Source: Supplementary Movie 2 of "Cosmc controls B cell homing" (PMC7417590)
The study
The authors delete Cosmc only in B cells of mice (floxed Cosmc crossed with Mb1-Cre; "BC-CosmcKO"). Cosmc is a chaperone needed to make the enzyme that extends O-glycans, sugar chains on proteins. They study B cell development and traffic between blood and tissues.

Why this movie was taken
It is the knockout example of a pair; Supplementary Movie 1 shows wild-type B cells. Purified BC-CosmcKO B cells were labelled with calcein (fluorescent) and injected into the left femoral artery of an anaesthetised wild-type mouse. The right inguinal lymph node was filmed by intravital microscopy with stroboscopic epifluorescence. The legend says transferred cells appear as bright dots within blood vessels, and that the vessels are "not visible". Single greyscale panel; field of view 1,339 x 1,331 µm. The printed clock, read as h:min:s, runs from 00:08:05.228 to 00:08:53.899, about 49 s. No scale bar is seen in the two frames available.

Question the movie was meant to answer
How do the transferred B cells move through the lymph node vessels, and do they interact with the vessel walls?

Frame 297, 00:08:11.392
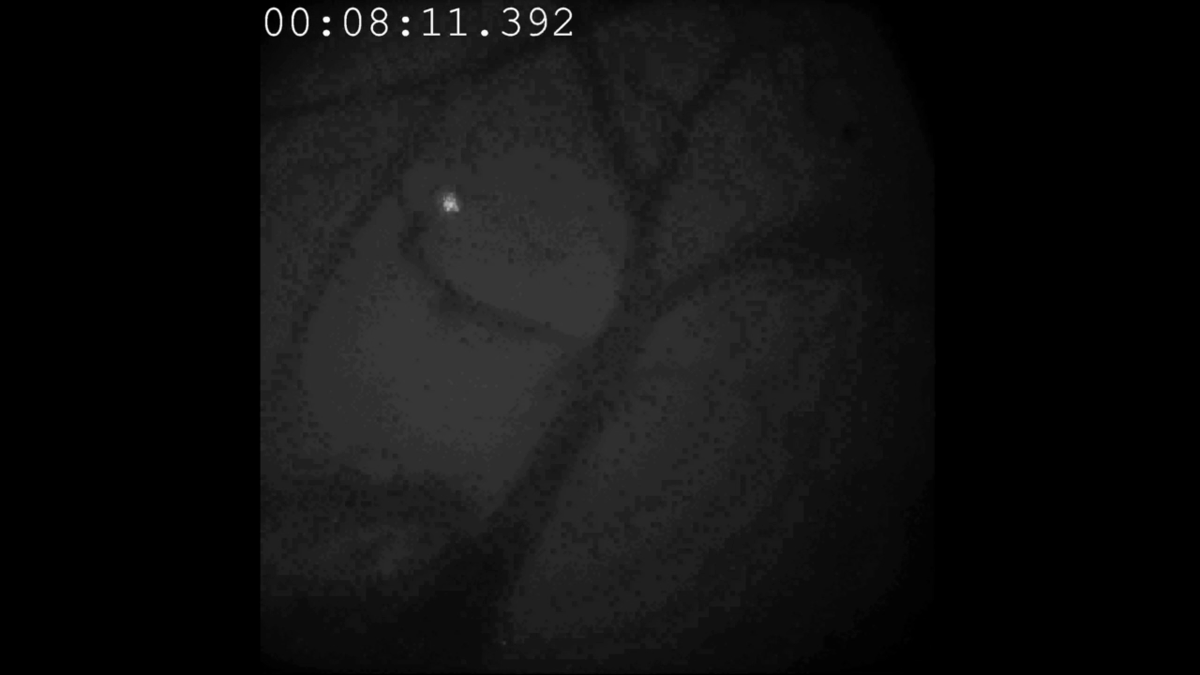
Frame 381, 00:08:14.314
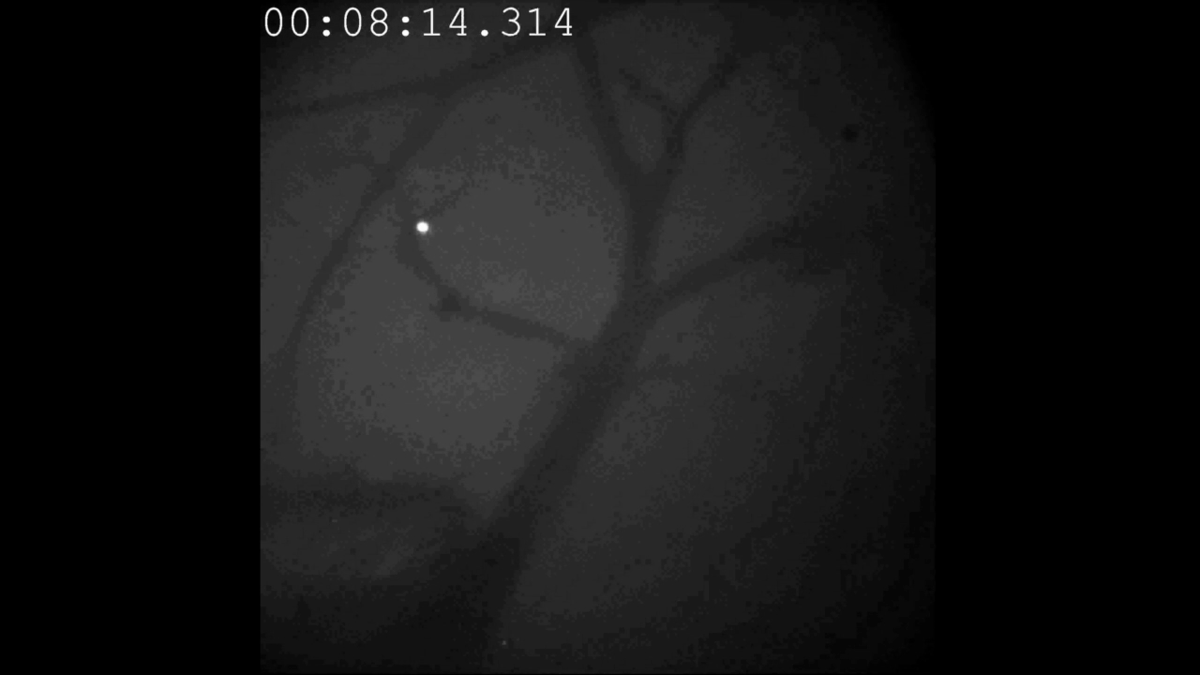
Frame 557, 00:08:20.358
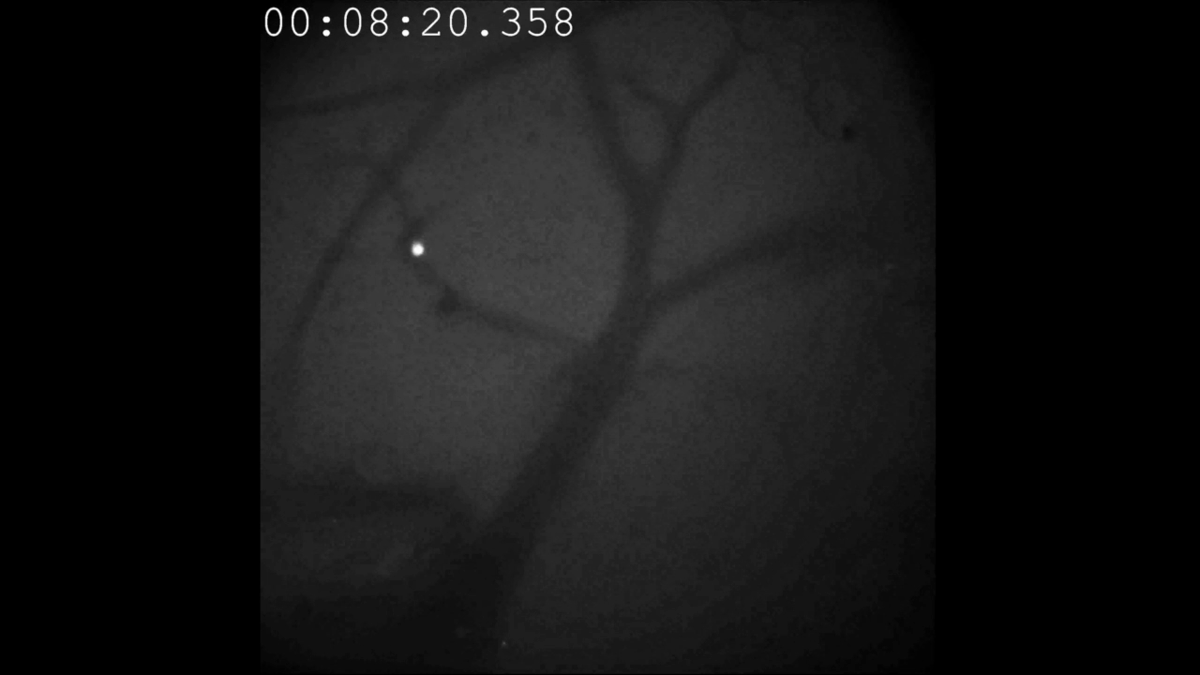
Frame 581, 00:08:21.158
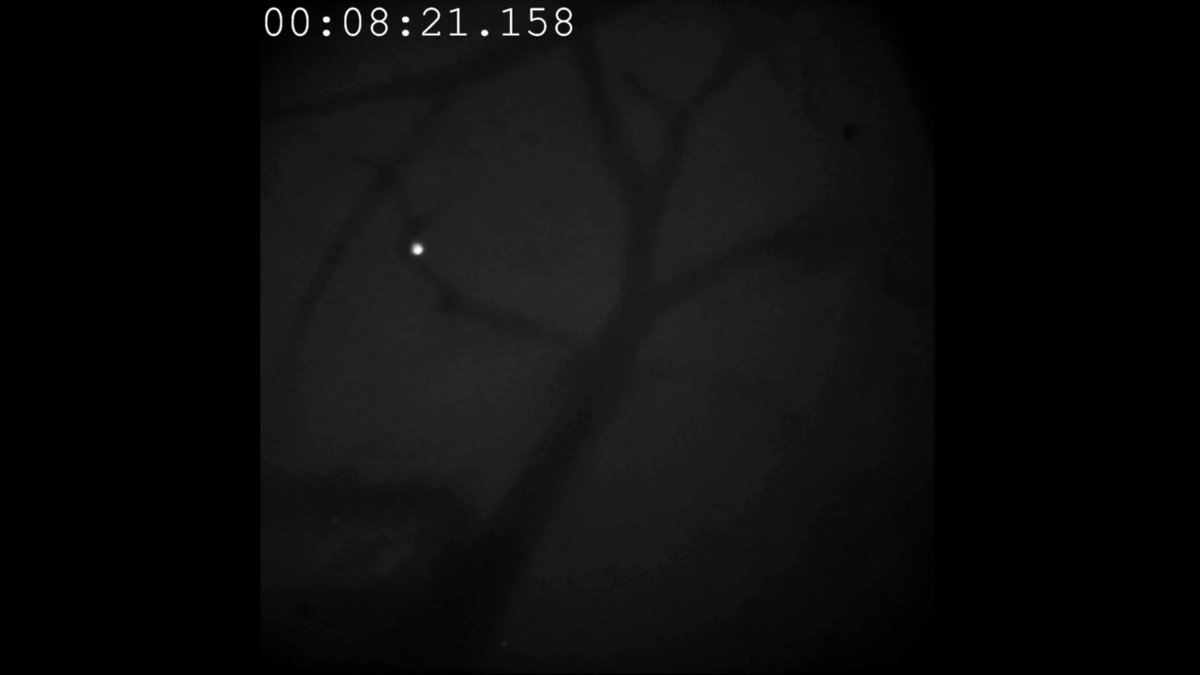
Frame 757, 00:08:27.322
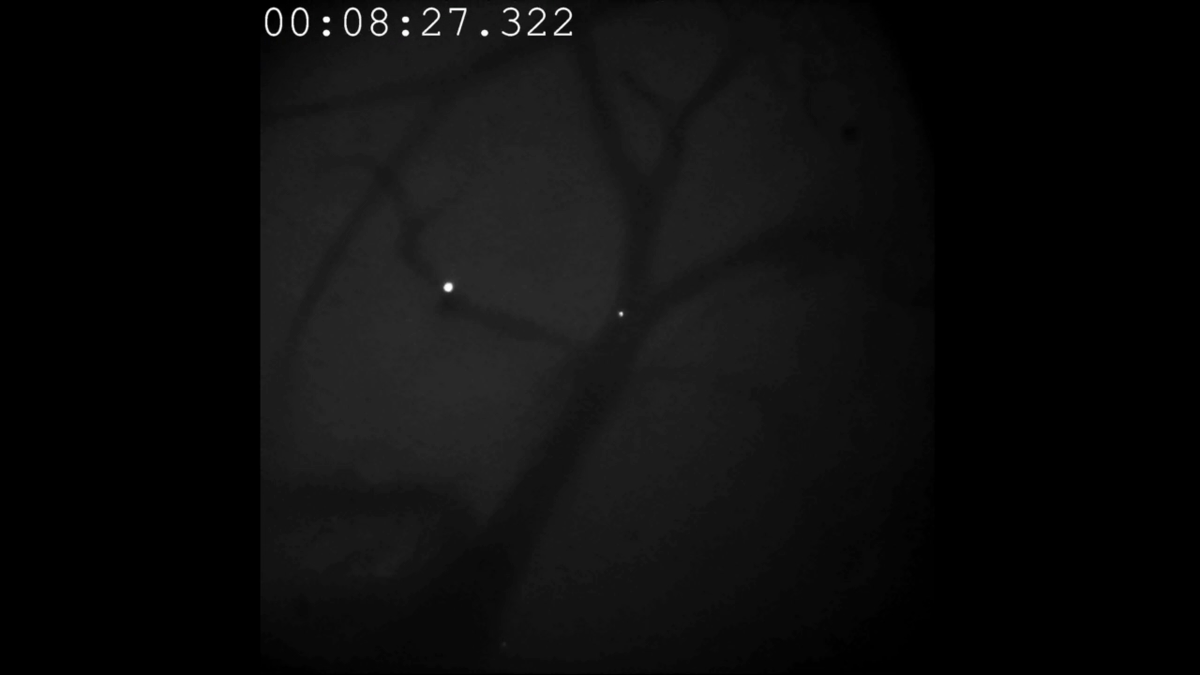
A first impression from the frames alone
The slow B cell's stops lie at or near feeder junctions. Seen: the cell stalls at the tributary entry (about frames 361-401), at the bend (521-581) and opposite the dark side stub (721-761). The notes add a pause near the mouth at about 08:34. A thin branch meets the entry, a hair-thin line meets the bend (sharp late frames), and the stub is probably a vessel running in depth, because it looks darker than its neighbour. Inference: the stops may be set by where feeders join, through stagnation zones or pushing of the cell to the wall, instead of by random failure of selectin bonds. Ligand-rich endothelium at junctions would give the same map. This matters for Cosmc because stops set by geometry would not depend on B cell glycans. One cell cannot separate these.

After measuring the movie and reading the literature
One rolling B cell's pauses near vessel junctions
One knockout B cell rolling through a lymph-node vessel made three of its five pauses, the longest three, near points where side vessels join, but the other two lay away from junctions, and the wild-type cells filmed in the same vessel paused at a spot the knockout cell rolled past, so nothing here shows that junctions cause the pauses.

First, what could not be tested. Whether junctions cause the pauses needs many cells, a flow measurement, a ligand stain and adhesion-free beads; none is in these files. The one test I could run on all the pauses went against the idea.

A single knockout B cell takes about 24 s to pass a curved tributary of a lymph-node vein. I tracked it against a registered vessel map. It pauses for 2.3 s at the entry junction, 4.6 s at the bend and 3.9 s just upstream of a dark side stub. Two shorter slow spells lie 84 and 119 µm from any junction I could mark; one is the pause the notes placed near the mouth. So 3 of 5 pauses, the longest three, are near feeders.

The feeders are real. The wild-type movie shows the same vessels: a vessel joins the bend from the left, and the stub is an inflow, because cells rise blurred from depth and sharpen at its mouth.

Junction zones 35 µm wide on either side cover 47% of the path. The three longest pauses are closer than chance (p = 0.02, picked after the fact); all five are not (p = 0.56); the dwell test varies with the distance allowed, p = 0.01 to 0.24.

The wild-type cells help only partly. Three of three seen in this tributary paused at the stub mouth, from under 1 s to about 13 s. But all came out of that stub, and they paused 25-75 µm downstream of the knockout cell's stop. The knockout cell crossed that stretch at roughly 50 µm/s. The genotypes do not share a pause spot. No wild-type cell tested the bend or the entry.

The knockout cell is seen to keep to the wall of its entry branch and to move slowly between pauses as well, while a released wild-type cell moves at about 0.9 mm/s by eye. I infer adhesive rolling with irregular dwell; bonds, shear and ligand are untested. One wild-type cell did not clearly keep to one wall.

The paper's Fig. 5 plots rolling and sticking fractions and rolling speed by venular order, not stop positions. Geometry-favoured leukocyte adhesion is already published. What is left is an anecdotal B-cell instance, and the useful fact that both movies show one vessel field, so stop maps could be compared in the full 20-minute recordings.

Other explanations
1. Confluence flow biases where adhesion holds: about 15%. For: three longest stops, 3 of 3 WT cells, published adhesion at expansions. Against: the knockout cell was already on that wall before the left feeder and stub and did not stop at the stub mouth. Flow not measured.
2. Ligand-rich patches: about 10%. Gives the same map as 1; no stain. The differing knockout and WT spots at the stub do not favour one shared patch, though they lie on different walls.
3. Hydrodynamic stalling without bonds: under 5%. Against: slow one-wall movement everywhere in the tributary and different dwell of neighbouring WT cells. Untested without beads.
4. Artefact of drift, repeated frames or display: under 2%. Against: small drift, a running clock, other cells passing during stops.
5. Squeezing at the bend: low; the vessel is about 36 µm wide.

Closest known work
Nearest: PMC6008471 (opened). Leukocytes adhere preferentially after volume expansions such as capillary to post-capillary venule transitions, in inflamed pial vessels and in microchannels, red cells forcing them to the wall. Same: vessel geometry sets position. Differs: firm adhesion of other leukocytes, not seconds-long pauses of B cells in a lymph node. Left as new: only an anecdotal B-cell instance (1 knockout and 3 WT cells).
PMC11163055 (opened): modelling of tumour cells in curved vessels; cites in vivo work with more adhesion in curved and bifurcated microvessels. Differs in cell type.
PMC9715433 (opened): hot spots for T and B cell transmigration in lymph node HEVs. A later step, not tied to junctions in the passages read.
PMC6581778 (abstract only): lymphocyte crossing of HEVs; no stop map in the opening.
PMC7417590 (source, opened): same cells, no positional analysis.

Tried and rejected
Drift or splicing as the source of stops: rejected. The 08:34 pause as a mouth stop: rejected, about 120 µm short. One pause spot shared by both genotypes: my first draft claimed this; rejected, because WT cells paused 25-75 µm downstream of the knockout stop and the knockout cell rolled through that stretch. Pushing to the far wall by the stub inflow: not needed, the cell was already there. Static WT spots as extra stop sites: not used; the one beside the bend and the one near the upper branch are out of focus, and a sharp one at about (346,175) on a thin vessel was not mapped against junctions.

Weak points: the automatic WT detector gave many false peaks, so WT cells were checked by eye and short tracks. The third WT cell was followed by the tracker only to frame 1465; that it is the same cell to frame 1737 rests on the kymograph and later detections across a focus change. The first WT cell's offset runs from +24 to -12 µm, so it does not keep to one wall, though stage movement makes this uncertain. A failed registration call (4) was rewritten (6). The micron scale in a check was about 25% too large; a check values are used.

